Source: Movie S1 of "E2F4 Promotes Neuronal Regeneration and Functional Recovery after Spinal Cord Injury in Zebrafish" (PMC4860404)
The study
The authors compare public gene-expression data from spinal cord injury in mouse, rat and zebrafish, then set up a spinal cord injury model in larval zebrafish to test the role of the transcription factor e2f4, using the E2F4 inhibitor HLM006474, swimming assays and imaging of neurons.

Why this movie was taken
It documents the surgical method. A zebrafish larva, 5 days post fertilization and anaesthetised with 2-phenoxyethanol in 0.3 × Danieau's solution, is filmed in a single colour view with no fluorescent marker. The probe of a microdissection device (Gastromaster, worked by a foot switch) is to be placed on the dorsal skin above the caudal end of the swim bladder to cut the spinal cord. No inhibitor treatment is described for this step. The strain is not stated for this movie; the paper uses albino fish for behaviour, but this larva shows dark pigment. Frame interval and playback speed are not given. The scale bar at lower left appears to read 100 µm.

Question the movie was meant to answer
How is the device used on the larva, and what visible change, if any, does it make to the body, and where?

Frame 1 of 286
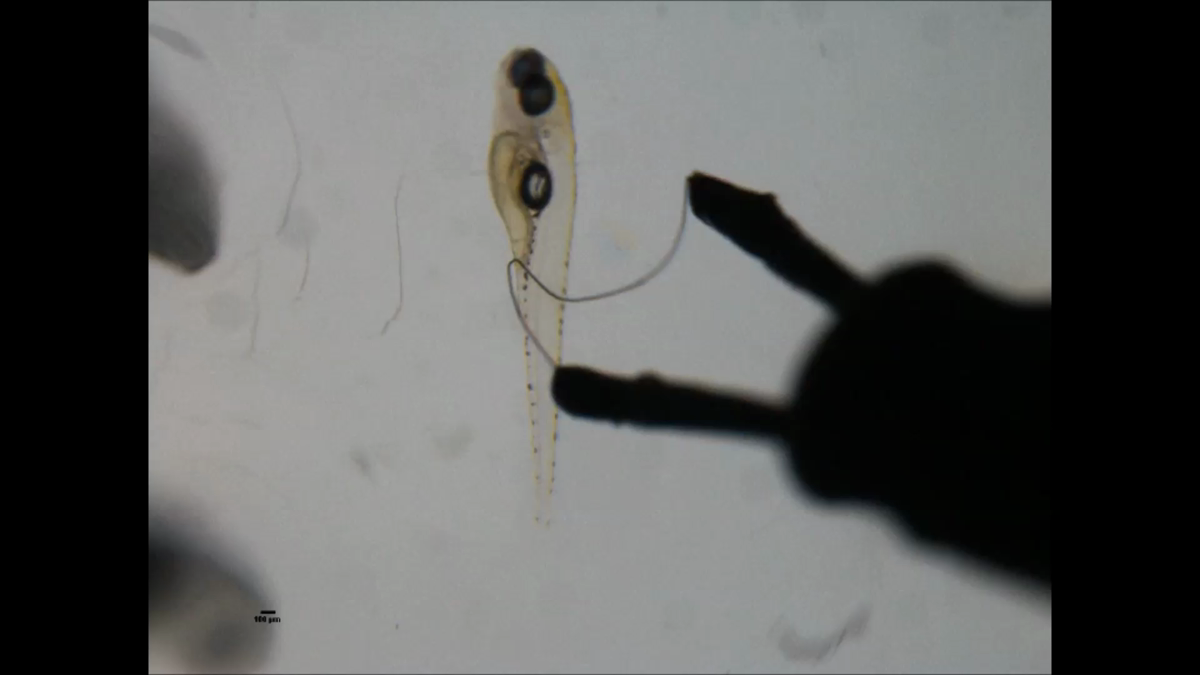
The system is the trunk of a 5-day zebrafish larva, in which a thin spinal cord runs just above the notochord and is flanked by segmented swimming muscle. Reticulospinal axons, including the Mauthner axons, descend from the hindbrain through this cord to excite spinal interneurons and motor neurons, which drive alternating tail bends. Cutting it at mid-trunk should disconnect the caudal circuits from the brain. In other studies, larval zebrafish regrow axons across such a gap within a day or two, many of them ahead of and without needing glial processes (PMC5526933). This movie tests only the first step: whether the device can make a local lesion.

For now the larva is intact and has inflated its swim bladder, whose gas refracts light into a dark rim. It lies tilted on its side, with both eyes visible, the gut bulging ventrally and its back toward the instrument. Its straight, unbroken outline and continuous rows of melanophores along the dorsal and ventral trunk show no wound; where the wire crosses the back, it lies between two dorsal melanophores about 100 µm apart. The cord itself cannot be resolved without a label. The probe's fine wire loop crosses the trunk caudal to the swim bladder, behind the described site; one view cannot show whether this is its final position or whether it touches the skin. The relaxed posture fits anaesthesia, but a single frame cannot prove immobility.

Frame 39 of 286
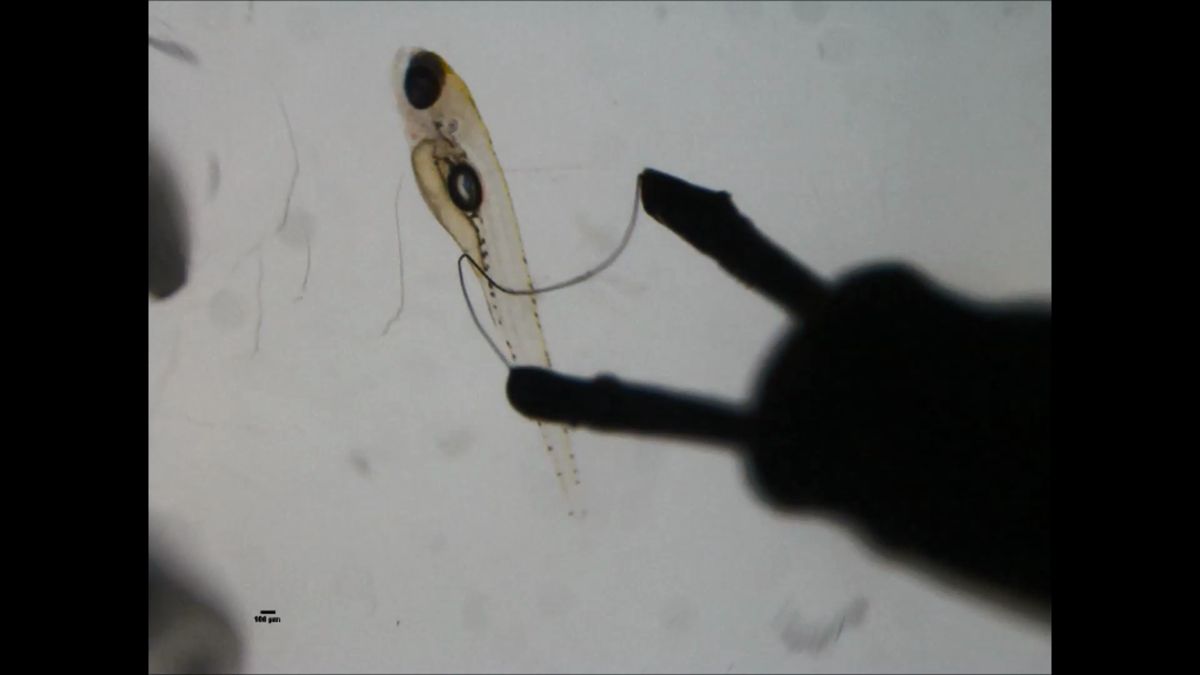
The larva is being moved passively, with no sign that its swimming circuits are active. Between about frames 7 and 20 its head swings toward its ventral side while the tail tip swings the opposite way, so the body pivots around the mid-trunk, and only small adjustments follow. The probe shifts at the same time and the trunk stays nearly straight, so contact with the wire or fluid drag probably turned it. In unanaesthetised larvae, touch excites sensory neurons that can recruit the Mauthner cells and drive a fast C-shaped bend. No such bend appears in the sampled frames, which strengthens the case for effective anaesthesia, though the touch may have been too weak.

The larva also rolls into a fuller side view: the two eyes now overlap, and its back lies in profile toward the probe body. The wire still crosses caudal to the swim bladder, and the dorsal skin and melanophore row remain continuous, so no lesion is visible yet.

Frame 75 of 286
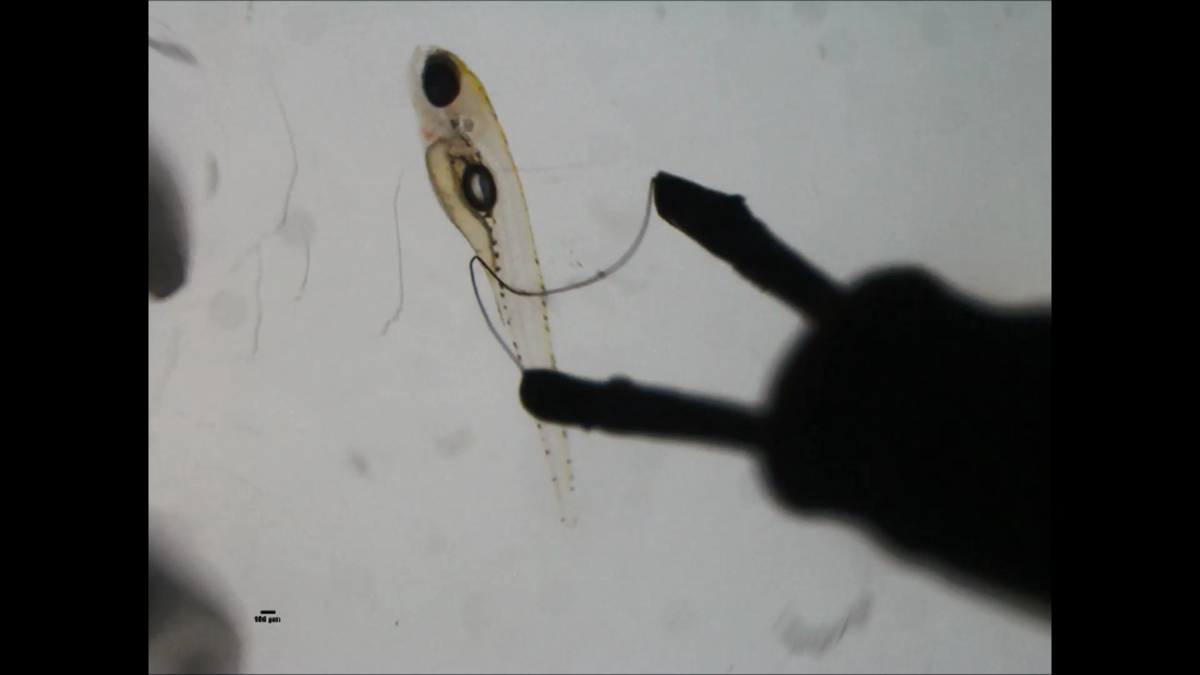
The wire is probably beginning to damage the back beneath it. Around frames 53–54 the dorsal skin edge darkens where the wire crosses it, and a fine wisp of material sticks out into the fluid. From about frames 61–65 dark, rough material collects along the wire inside the trunk, on its head-ward side. The wire's shadow over the trunk is about a third deeper than at frame 39, with no such rise over open fluid. Torn or coagulated skin and muscle would do this, although debris caught on the wire could add to it. No open gap separates the tissue, and the cord's state is unknown.

Small specks appear in the fluid just off the back from about frame 54, at the same time as the wisp, so tissue fragments or bubbles from a first pulse of the device are both plausible.

The larva still behaves as a relaxed body moved from outside. Its head shifts dorsally along with the probe by roughly 100 µm, mostly in two steps near frames 46 and 71. The wire stays between the same two dorsal melanophores as both move, which supports contact. The trunk shows no alternating bends or C-bend to suggest that spinal motor circuits are firing, although the larva is sampled coarsely and a brief twitch could be missed.

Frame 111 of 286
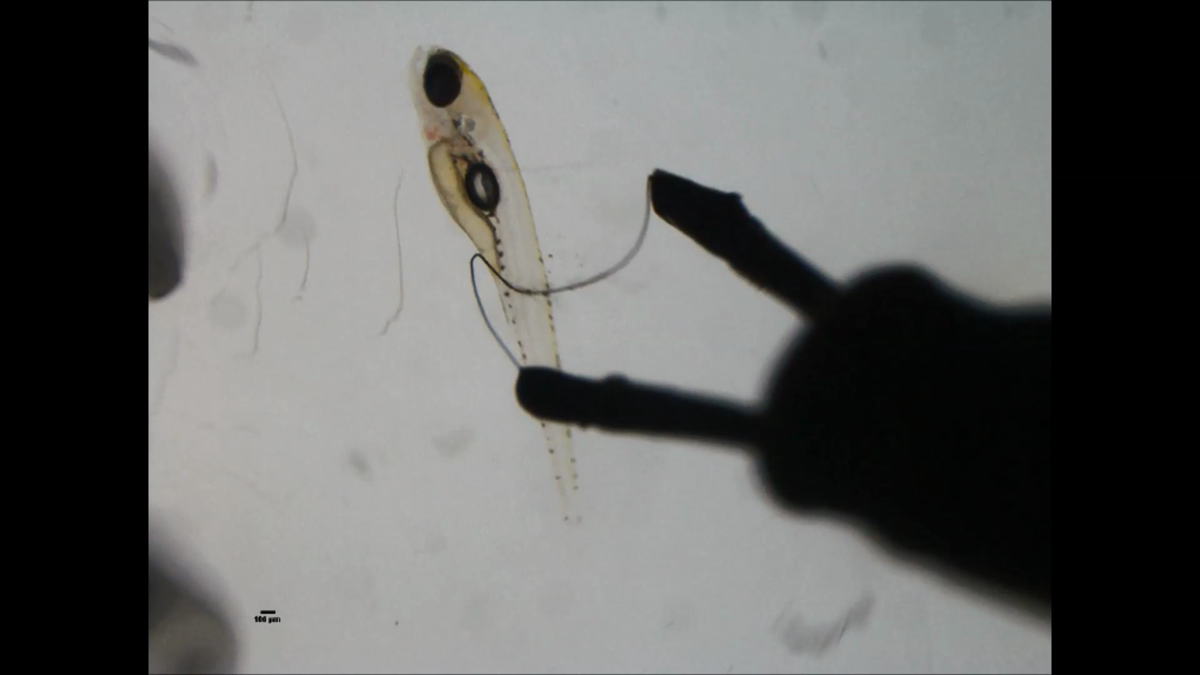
Damage under the wire is probably advancing while the larva stays limp. The dark, rough material along the wire inside the trunk persists, and by frame 91 a dark clump forms where the wire crosses the dorsal skin edge, with fuzzy strands reaching into the fluid on both sides; by about frame 99 it is smaller. A faint oblique line also appears in the trunk just caudal to the wire. Torn or coagulated skin and muscle fit this best, because over open fluid the wire's shadow deepens only slightly. Debris sticking to the wire cannot be excluded, and no open gap is visible, so the depth of injury and the cord's state remain unknown.

The specks keep moving and thinning out. The cluster lies off the back until about frame 89, and later only a few dark specks remain, closer to the dorsal skin just ahead of the wire. They are therefore loose in the fluid and carried by local flow, probably together with fragments shed from the contact site.

The larva shifts dorsally by only about 10–20 µm, and the tail keeps its line with no bend, so no motor output from the spinal circuits is seen.

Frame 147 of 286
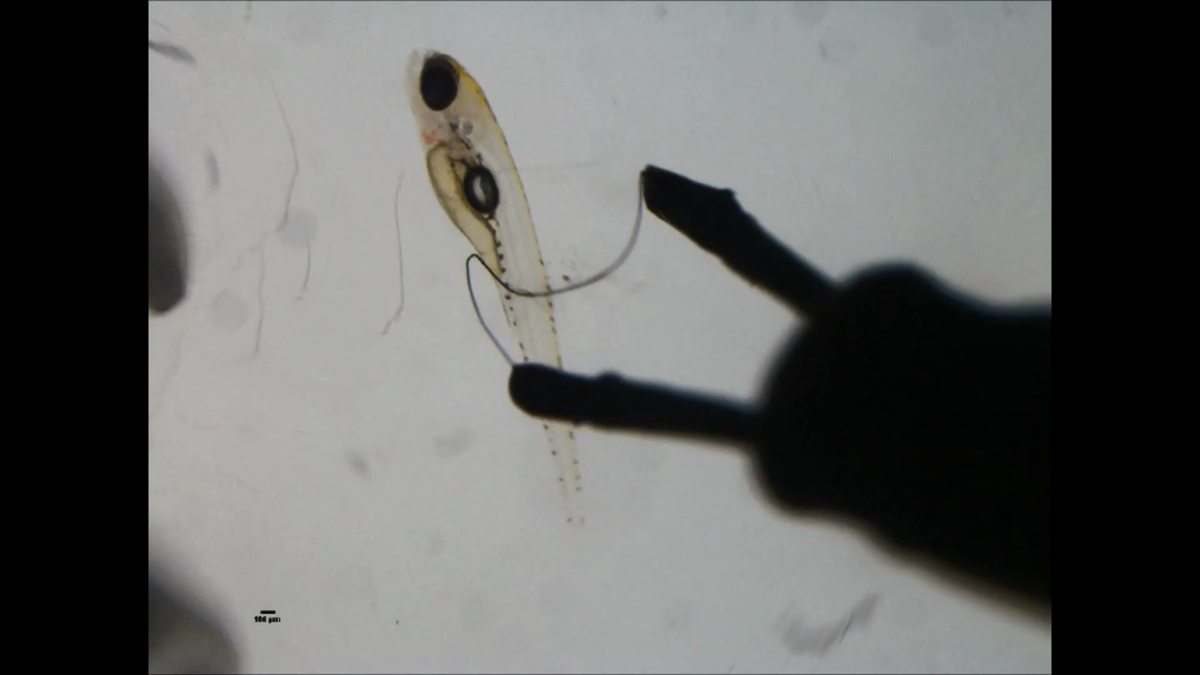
The tissue change along the wire persists, and its nervous system shows no sign of response. Inside the trunk the dark material stays on the head-ward side of the wire and by frames 144–147 stands slightly apart from it as a thin strip, with the faint oblique line still visible caudal to the wire. This probably marks the edge of tissue being opened or coagulated by the wire, although the wire still covers the site and no clear gap or blood can be seen. A cut through the cord is therefore not shown.

The specks are no longer simply thinning out: from about frame 126 a faint cluster reappears beside the wire off the back, and by frame 137 one darker clump stands there, still separated from the skin by clear fluid. Renewed appearance next to the wire could reflect bubbles or tissue shed during another activation, but eddies returning old debris would look the same.

The only body movement is a slight pivot, with the head drifting ventrally and the tail tip dorsally by roughly 30 µm each. The probe shifts ventrally too, so the larva is probably still being moved from outside rather than by its own muscle.

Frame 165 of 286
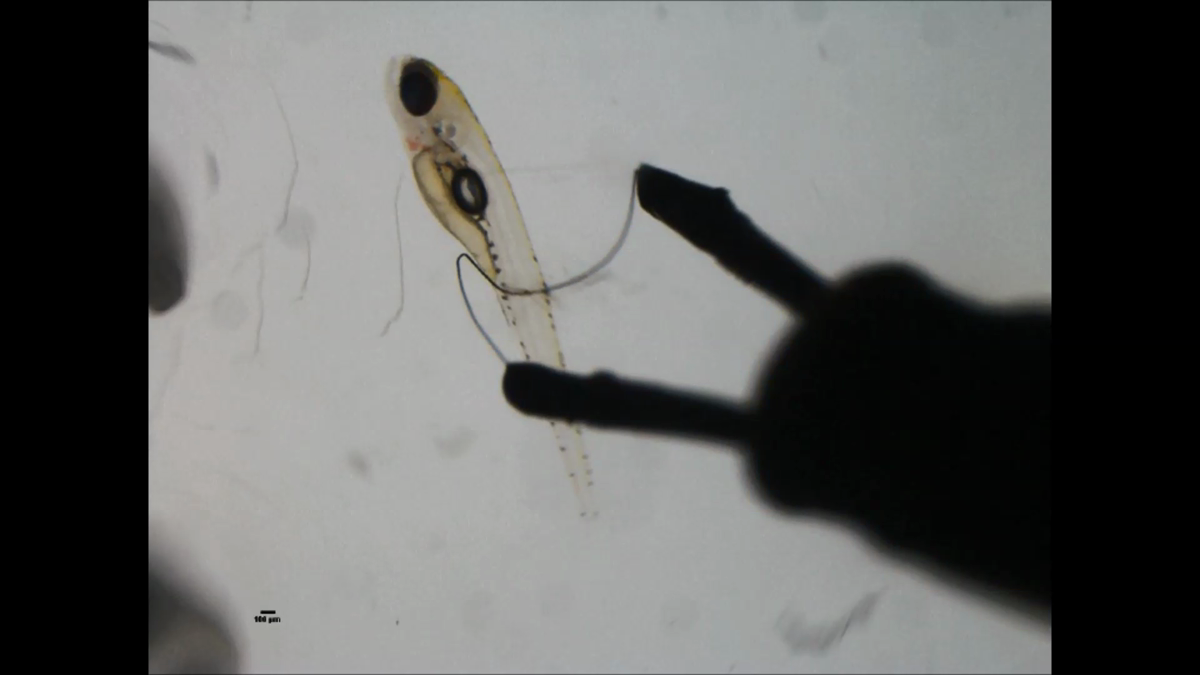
The larva is pivoted again as the probe shifts ventrally, with damage now showing at the skin edge as well as along the wire. Over the interval its head swings ventrally by roughly 140 µm, in steps near frames 150 and 158, and its tail tip dorsally by less. The turning point lies close to where the wire crosses the trunk, so the wire probably bears on the body there. The trunk shows no alternating bends, so passive rotation still fits better than motor output.

The dark clump is gone by frame 150, and a faint cloud beside the wire lies on its caudal side by frame 158, probably carried by fluid. From then on, the dorsal skin edge under the wire is dark and ragged, with short wisps beside it. The back also bends by about 10° at this point, against roughly 4° early in the movie, although that estimate is noisy. Together with the dark strip along the wire inside the trunk, this fits skin and dorsal muscle being cut or coagulated under the wire. The wire still covers the site, no open gap or blood is visible, and the cord cannot be seen, so transection is not shown.

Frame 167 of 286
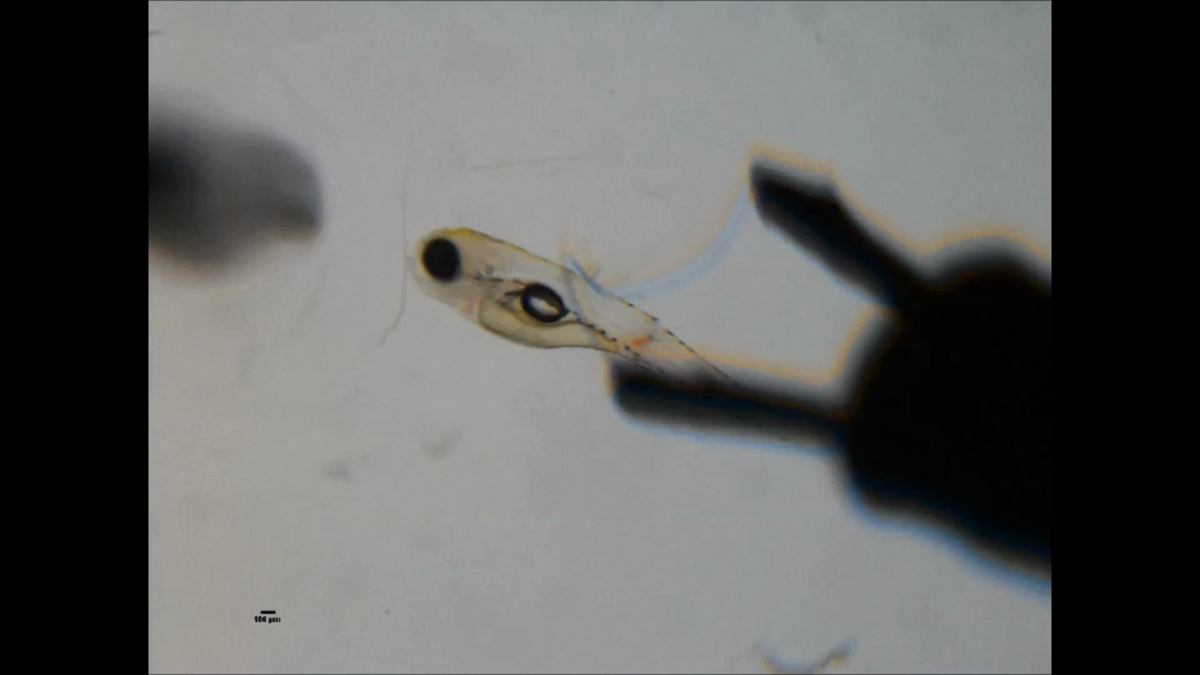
The trunk now carries a local wound: the dorsal outline is broken by a small notch caudal to the swim bladder, and a compact reddish patch lies deeper in the trunk, beside the notch. The patch is probably pooled erythrocytes, coloured by haemoglobin, from torn vessels. In larvae the dorsal aorta and cardinal vein run below the notochord, with finer vessels between muscle segments, so the damage may reach past the skin. The cord lies between the dorsal skin and the notochord, in the likely path of a cut, but its severance is not visible.

The notch is roughly 600 µm behind the swim bladder and lies between the same two dorsal melanophores that the wire crossed before. Those cells were about 100 µm apart and are now nearer 140 µm, so the skin has opened between them, and the dark, ragged change seen under the wire was probably the lesion forming. The larva, probe and focus all jump in one step, suggesting an edit or unrecorded interval, so the end of the cut is not seen. The wire is now defocused and lies further toward the head, so it no longer lies in the wound.

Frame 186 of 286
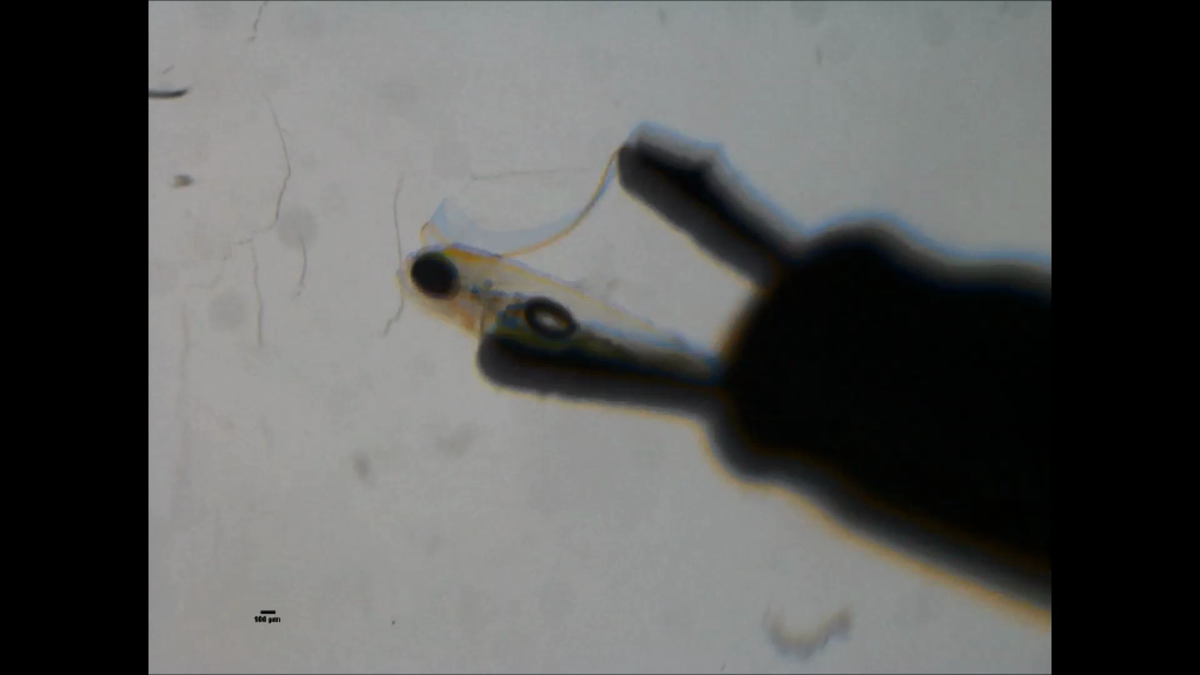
The wounded larva stays limp, with no sign that its spinal circuits are driving muscle. Its head and swim bladder shift by less than about 100 µm up to frame 183, even as the probe arm sweeps over the trunk and advances toward the head, and the visible tail stays straight. This stillness cannot show paralysis from a cut cord, because anaesthesia alone would produce it.

The wire and arm come into or go out of focus separately from the larva, most clearly by frame 186, when the body blurs as the wire sharpens. In this interval the probe is therefore probably above the fish rather than pressing on it. The small shift of the body by frame 186, up to roughly 100 µm ventrally, could be passive drift or a slight push.

From frame 170 the arm hides the notch and the reddish patch, and by frame 186 the exposed trunk is too blurred to show them. Their disappearance does not indicate wound closure or blood clearance, and no new lesion is visible.

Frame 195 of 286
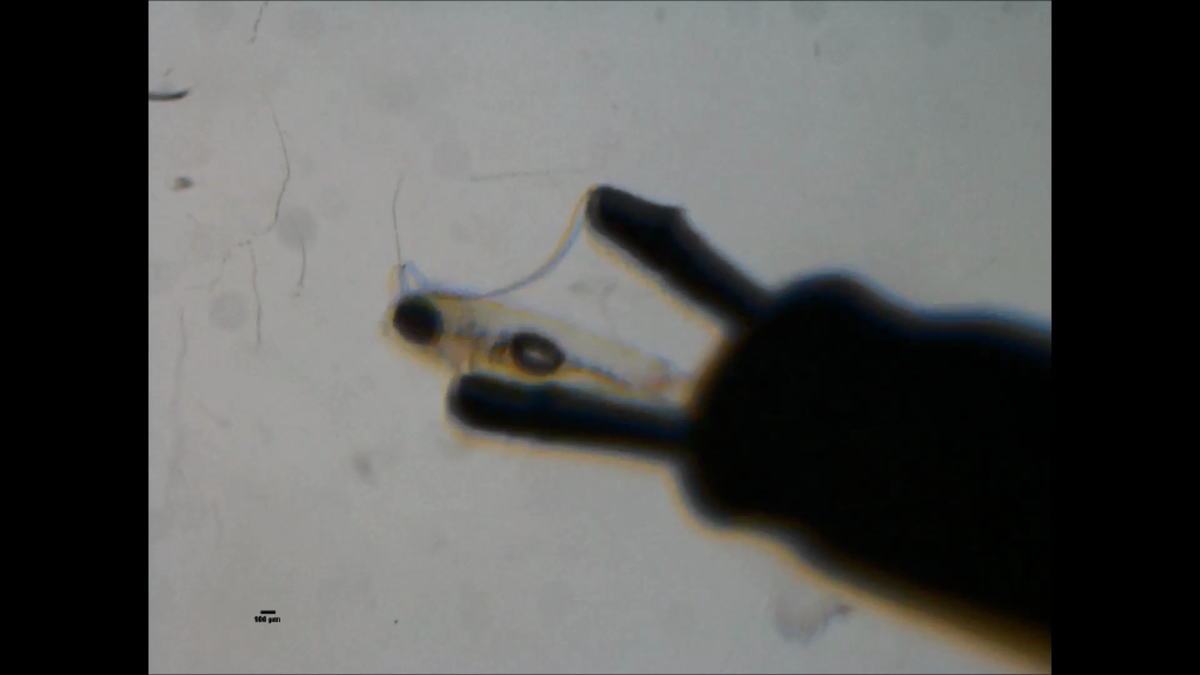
The wounded larva is again carried as a limp body, and the red patch in its trunk comes back into view. It barely moves until frame 189. The probe then shifts ventrally and its head follows by roughly 300 µm, the swim bladder by somewhat less, so the body also pivots slightly. The visible trunk stays straight, with no bend to suggest motor output. Because the wire lies along the back of the head and both move the same way, it probably pushes the larva, directly or through fluid. My view that the probe was simply above the fish therefore fits this interval less well.

As the trunk is uncovered by frames 192–195, the reddish patch shows roughly 600 µm behind the swim bladder, where it was first seen. The probable erythrocytes have thus stayed pooled locally, supporting real vessel damage rather than loose debris. The dorsal edge is too blurred to judge the notch, and the cord remains unresolved.

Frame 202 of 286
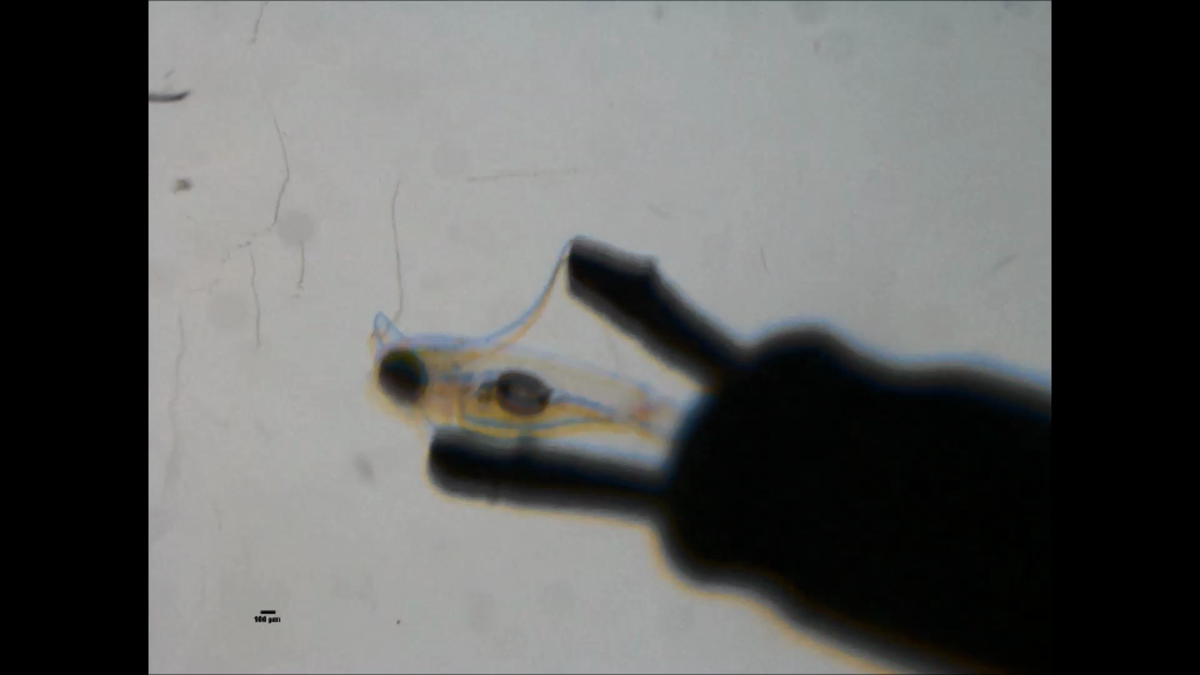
The wounded larva is still being carried as a limp body. Its head moves ventrally in the same direction as the probe, with the wire beside it, whereas active swimming would bend the trunk, which stays straight where visible. The movie shows only a few distinct views here, each held for several frames, so it cannot show whether larva and probe start and stop together. The head travels nearly 400 µm, the swim bladder about 300 µm and the red patch only about 200 µm, so the body also pivots around a more caudal point. The wire beside the head is probably pushing it, though fluid drag could contribute.

The red patch moves with the trunk and keeps its distance behind the swim bladder, which supports blood held in or on damaged tissue. Beside it, the pale dorsal muscle seems to break off, consistent with the earlier notch, but defocus limits this reading. The belly outline, uncovered by 202, shows no break, so visible damage remains local. Cord severance is still unproven.

